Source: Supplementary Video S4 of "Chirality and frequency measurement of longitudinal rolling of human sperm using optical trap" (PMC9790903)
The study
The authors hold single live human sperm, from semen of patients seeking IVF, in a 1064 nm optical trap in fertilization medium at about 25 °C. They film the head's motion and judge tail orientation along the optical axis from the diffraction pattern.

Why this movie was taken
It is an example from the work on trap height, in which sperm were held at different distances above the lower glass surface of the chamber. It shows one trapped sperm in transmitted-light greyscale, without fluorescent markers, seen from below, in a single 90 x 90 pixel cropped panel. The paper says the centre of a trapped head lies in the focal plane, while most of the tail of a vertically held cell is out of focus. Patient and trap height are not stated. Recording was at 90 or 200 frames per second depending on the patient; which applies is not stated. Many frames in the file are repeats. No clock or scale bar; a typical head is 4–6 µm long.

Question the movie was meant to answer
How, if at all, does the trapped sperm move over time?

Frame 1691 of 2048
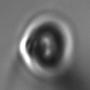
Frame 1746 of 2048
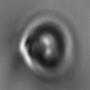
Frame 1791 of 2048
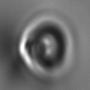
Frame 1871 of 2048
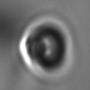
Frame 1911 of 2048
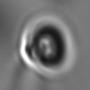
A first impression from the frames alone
Dark material appears at successive places round the head. Seen: darkness is beyond the lower end opposite the band (1637-1695), spreads below and around (1746-1753), is beside the flank (1791-1812), nearer the upper end (1870), and finally beyond the upper end (1987-2046). The order follows one direction around the head, although the last patch grew in place while the lateral one was fading and no crossing was seen. Inference: a second sperm or particle circling in the trap fringe or in flow made by the tail, several visitors, or slow reorientation of this cell's distal tail while its base stays put.

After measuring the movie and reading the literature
Out-of-focus visitors shadow a trapped sperm
Dark smudges do appear one after another around the held sperm, but they are most likely out-of-focus objects passing by, perhaps other sperm, and an orbit round the cell was not shown.

What cannot be tested comes first: the crop hides the surroundings, there is no focal series and no bead or dead-cell control. The identity of the dark objects, their depth and the cause of their path are therefore open.

The movie shows one trapped sperm. The paper cites this file for stuck sperm that swing instead of rolling. The darkness around the head is real. A broad patch enters at the lower right from about frame 1593, lies below the head at 1721, beside it at 1805 and at the upper left at 1857, about 40-60 grey levels below a background that varies by 1-3. The reader's order is right.

Circling is not established. The reader missed an earlier, weaker visit at about 1005-1100, which moves down the left edge; the later one moves up it. The two visits in this movie thus run in opposite senses, which a steady circulation would not predict. The late patch does not keep a constant distance, and its best circle is not centred on the head, though a circle fits slightly better than a line and the crop biases both. The final patch grows at the top right while the left one fades; the strip between stays bright, so no crossing occurs inside the crop, but a loop outside it is possible.

The head's image also changes: between 1737 and 1776 its bright ring dims and its contrast falls to 0.78. I first read this as the object lying over the head. A further test went against that: just outside the far side, the background is not dark. Altered illumination, or a small tilt or height change of the head, fits as well. The image later returns to normal.

The best account is that out-of-focus objects pass by, perhaps free sperm in diluted semen. Video3 gives one parallel, a dark blob moving from the right edge to the bottom beside a trapped cell, also clockwise. Thus 2 of 3 passes seen are clockwise, too few to mean anything. Videos 1, 2 and 5 have no comparable dark event, though two weak slow changes in Videos 1 and 5 are unexplained. The cell's own tail is less likely: the tail band stays in place and the head does not roll, unlike in Video1.

The paper, read in full, and both figures do not mention a visitor. A later study cropped its field to exclude other swimming sperm, so the kind of event is known. A sensible precaution is to leave frames 1005-1100 and 1593-2048 out of intensity-based readings of this head.

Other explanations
1. One body circling in the trap fringe or in tail-driven flow: about 0.1. For: ordered along three sides. Against: the earlier visit runs the other way (1 of 2), distance not constant, best circle not centred on the head, no crossing to the last patch inside the crop. A loop outside the crop, or a single pass bent by trap or flow, is not excluded.

2. This cell's own distal tail reorienting: about 0.08. For: the paper suggests that long tails touch the glass in stuck cells, and Video1's own tail makes dark patches. Against: those follow head rolling; here the head does not roll, the tail band stays, and the patch is broad and deep.

3. Focus, display or compression artefact as the sole cause: about 0.02. Changes are local and far above quiet noise.

4. Debris, round cell or dead cell rather than sperm: about 0.2, a sub-case of the best explanation.

5. The top patch as another part of the same visitor, not a separate object: not separable; both fit a check.

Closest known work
PMC10400645 (passages opened) is nearest: a 150 x 150 pixel region round the trap was used "to exclude interference from other swimming sperms". Same: other sperm are a known nuisance near a trapped one. Left as new: only this individual, unlabelled example, with its order and timing; no new principle.

PMC3926395 (keyword search only, no match): rotation of trapped human sperm.

PMC6366881 (passages opened): sperm moved one by one; no passing second cell in those passages.

PMC9790903 (source, read): no mention.

PMC4201752 (listing only, not opened): trapped bacteria pairs; a different question.

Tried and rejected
Shadow covering the whole head: withdrawn as a claim; the far-side background is not dark. 
Last patch certainly a separate entry: narrowed; there is no bridge inside the crop, but a path outside it, or one long cell, remains possible. 
No visitor signs at all in Videos 1, 2 and 5: narrowed to no comparable dark event; weak events in Videos 1 and 5 remain. 
Repeated or spliced frames: no kept pair is closer than rms 1.86, and no repeat period shows; the time base is unknown. 
Lasting effect on the cell: swing rolling sd during the visit 163-271, within the quiet range (lowest 156, median 274). 
Video3 track: some frames (for example 32, 40, 41, 50) are contaminated by the trapped cell.

